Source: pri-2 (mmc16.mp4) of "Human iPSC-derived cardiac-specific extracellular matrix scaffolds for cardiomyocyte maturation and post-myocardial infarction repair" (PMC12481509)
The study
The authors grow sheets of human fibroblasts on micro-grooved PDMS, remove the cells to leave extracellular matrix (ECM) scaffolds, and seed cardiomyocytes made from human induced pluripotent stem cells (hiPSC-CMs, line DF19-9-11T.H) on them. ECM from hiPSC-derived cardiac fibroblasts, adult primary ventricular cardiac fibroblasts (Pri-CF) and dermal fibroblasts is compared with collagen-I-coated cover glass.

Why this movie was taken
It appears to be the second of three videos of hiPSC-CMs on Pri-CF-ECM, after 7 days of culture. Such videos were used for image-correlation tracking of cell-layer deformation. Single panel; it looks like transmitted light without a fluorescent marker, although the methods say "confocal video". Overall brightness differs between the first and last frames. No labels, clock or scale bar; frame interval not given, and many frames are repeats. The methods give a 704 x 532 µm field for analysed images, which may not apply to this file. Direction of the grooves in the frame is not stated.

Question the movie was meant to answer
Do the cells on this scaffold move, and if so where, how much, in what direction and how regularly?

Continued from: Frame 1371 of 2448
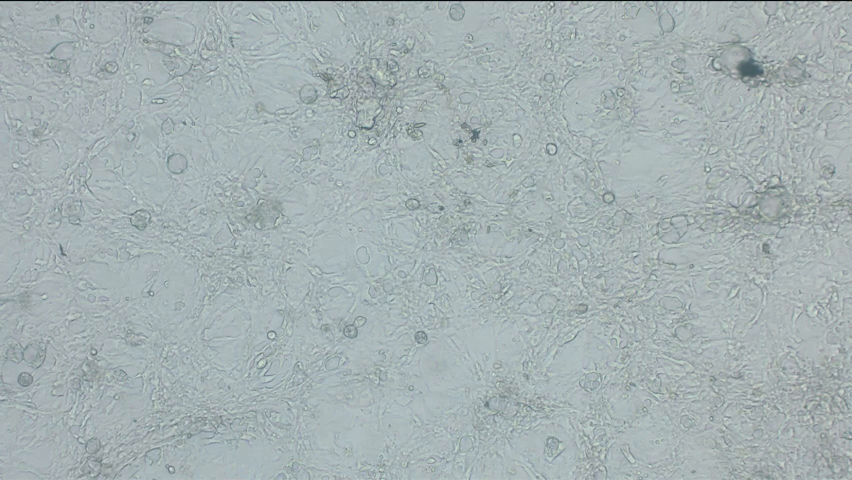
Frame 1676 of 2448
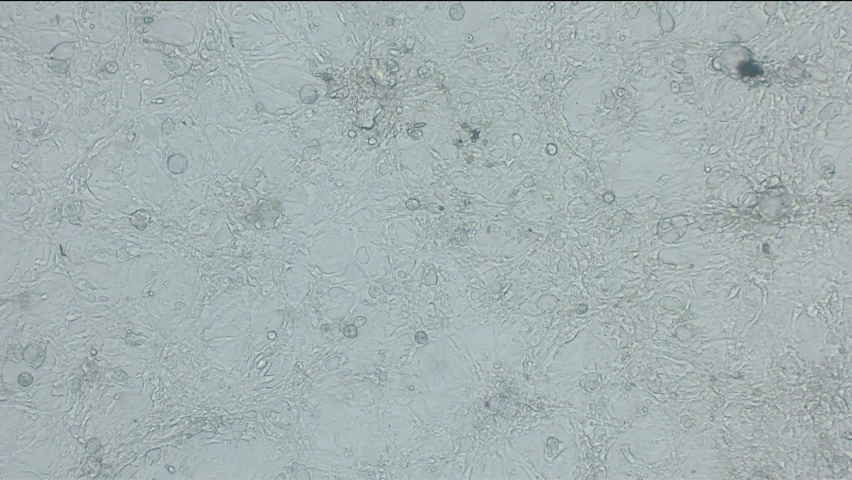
The cardiomyocyte layer beats seven times, about 41 frames apart, and ends at rest, while one small patch also acts by its own timing. The lobed cells beside the streaked aggregate look fuller at the start and slightly flatter at the end. The last frame falls about ten frames after one of their solitary narrowings, near frame 1666, and they have not quite filled out again. They narrow like this in at least five of the pauses here, usually for no more than a few frames, while the rest of the layer is still.

A sudden narrowing and slower return resembles a weak twitch: quick myofibril shortening, then recoil as calcium is cleared. Because nothing beyond the group moves with it, the cell is probably poorly coupled electrically to the layer, and its force is too small or too well anchored to pull neighbours along. The round cell on the oblique strand keeps still in these events but is carried a short way in each shared beat.

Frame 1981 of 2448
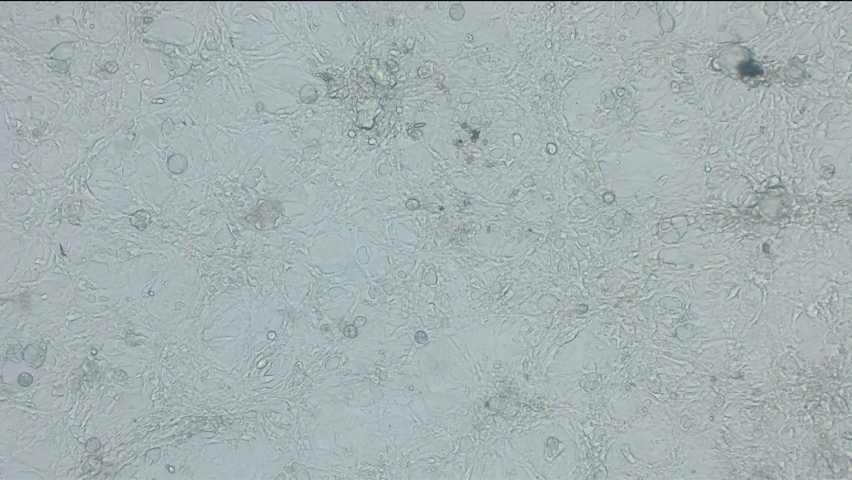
The cardiomyocyte layer beats seven times, and the final frame catches an eighth contraction in progress. The fibrous tract is in its pulled position, and the lobed cells beside the streaked aggregate are drawn toward it and slightly widened. Their fuller shape at this moment therefore fits being stretched by the shared beat and not relaxation. In the pauses they repeatedly narrow alone, at least six times here, the last only a few frames before the final beat.

These solitary events fall at varying points in the later part of the pause, so they do not appear to trigger the layer's beat. They may be rare in the early part because the group is then being held or stretched by the contracting layer, or because it fires with the layer and needs time to recover. The spacing of shared beats is mostly 40 frames, with one of about 50 followed by one of about 35, so the rhythm is regular with slight jitter.

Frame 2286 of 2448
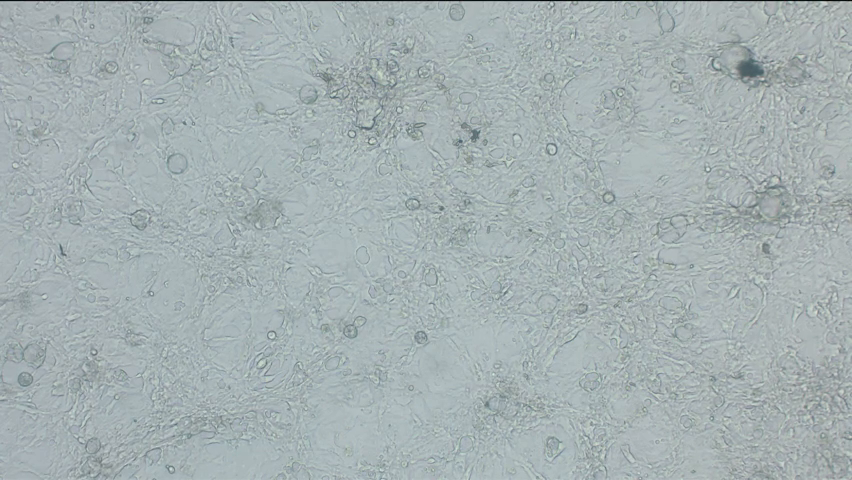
The cardiomyocyte layer relaxes from the beat at the start, makes seven more and ends at rest. Most are 40 to 45 frames apart, but three come closer together, about 30 to 35 frames from one to the next, near frames 2061, 2091 and 2126. The pull of the fibrous tract is as strong in these as in the others. A brief quickening of the pacemaker would explain this, though dropped frames in the file could imitate it. The following beats return to the usual spacing.

The lobed patch continues its double behaviour: pulled and widened with each shared beat, and narrowed alone in at least five of the pauses. Its slightly flattened form at the end comes in a pause, shortly after a weaker narrowing. Back-and-forth change without a lasting shift suits brief shortening and elastic recoil better than migration or slow contracture.

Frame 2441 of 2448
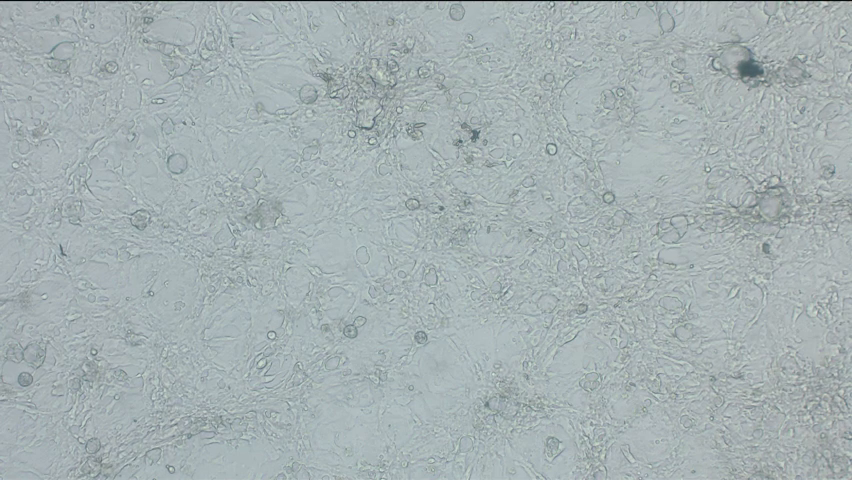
The cardiomyocyte layer beats four more times about 40 frames apart and ends relaxed. The fibrous tract near the left edge, well away from the lobed patch, is still the strongest mover. It is pulled toward the stellate cell and released in each beat with the same strength as at the start of the recording. The lobed cells end fuller, having relaxed from the last shared beat; any narrowing of their own in these pauses is weak.

In all, the movie shows a layer-wide, regular beat of small size, with 59 onsets counted and no migration or lasting contracture. Displacements point different ways in different patches, so the field has no single pulling axis. Only one group, the lobed cells, acts partly on its own timing. The shared rhythm fits electrically coupled cardiomyocytes, and the patchy directions fit local differences in how cells are aligned and anchored, though neither was measured.

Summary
Cardiomyocytes shorten when calcium lets myosin pull on actin. Adhesions pass that force into the matrix, and cells and matrix recoil once calcium is cleared. Here they share a decellularised matrix from adult ventricular fibroblasts with thin strands, dense aggregates and loosely attached round cells. Without a marker, cardiomyocytes cannot be told from residual matrix.

The layer beats regularly throughout. It seems to be recoiling from a beat when the movie opens, then contracts at about frames 36, 76 and 121 and on to 2416: 59 onsets in all. Each contraction is held for about 10 to 15 frames, relaxes quickly and then creeps back to the same layout, so there is no migration, lasting contracture or matrix rearrangement. Brightening to about frame 101 and dimming by frame 136 occur without displacement and report illumination or exposure.

One group behaves differently. The lobed cells beside the streaked right-hand aggregate are drawn toward it in each shared beat, and in about half of the pauses, at least, they also narrow briefly by themselves. Without a frame interval, none of these times converts to seconds.

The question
The cells do move: they beat in place but do not migrate. Where: nearly the whole field follows the same rhythm, strongest in the dense fibrous tract below the stellate cell near the left edge. How much: about a thirtieth of the lobed group's length in that tract, and several times less in most other places. In what direction: the tract moves mostly across its own axis, toward the stellate cell, while other patches move in their own directions, so no single axis dominates and alignment with the grooves cannot be judged. How regularly: beats come 41 frames apart on average, 35 to 45 in nearly all cases, with constant pull. Two gaps of about 30 frames could be early beats or dropped frames. Two other recordings on the same kind of matrix also beat, one about every 44 frames and one more slowly and less evenly, if their files are timed alike.

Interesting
First, the lobed cells narrow alone late in diastole, at points 15 to 35 frames after a shared beat begins, while nothing around them moves. They may be a poorly coupled cardiomyocyte with its own pacemaking or spontaneous calcium release. The movement is clear; its cause is a guess. Calcium imaging of the group and its neighbours, with dye transfer or connexin 43 staining, would test coupling, and blebbistatin would show whether the narrowing needs myosin.

Second, regions contract together to within a few frames, yet patches peak at slightly different moments: the curved fibre below the right-hand aggregate moves early and the stellate cell later. In other sheets of these cells, excitation crossed in one direction while contraction began at several sites (PMC7511828). Voltage imaging with faster, unrepeated frames would show whether activation order or local shortening speed sets the sequence here.

Third, the strongest mover is a dense tract, while several large aggregates hardly shift. The tract may hold more contractile cells, or pull against fewer anchors. Confidence in the difference is high, in the cause low. Troponin T with fibronectin and collagen staining would show who is there, and laser-cutting the tract would reveal its resting tension.

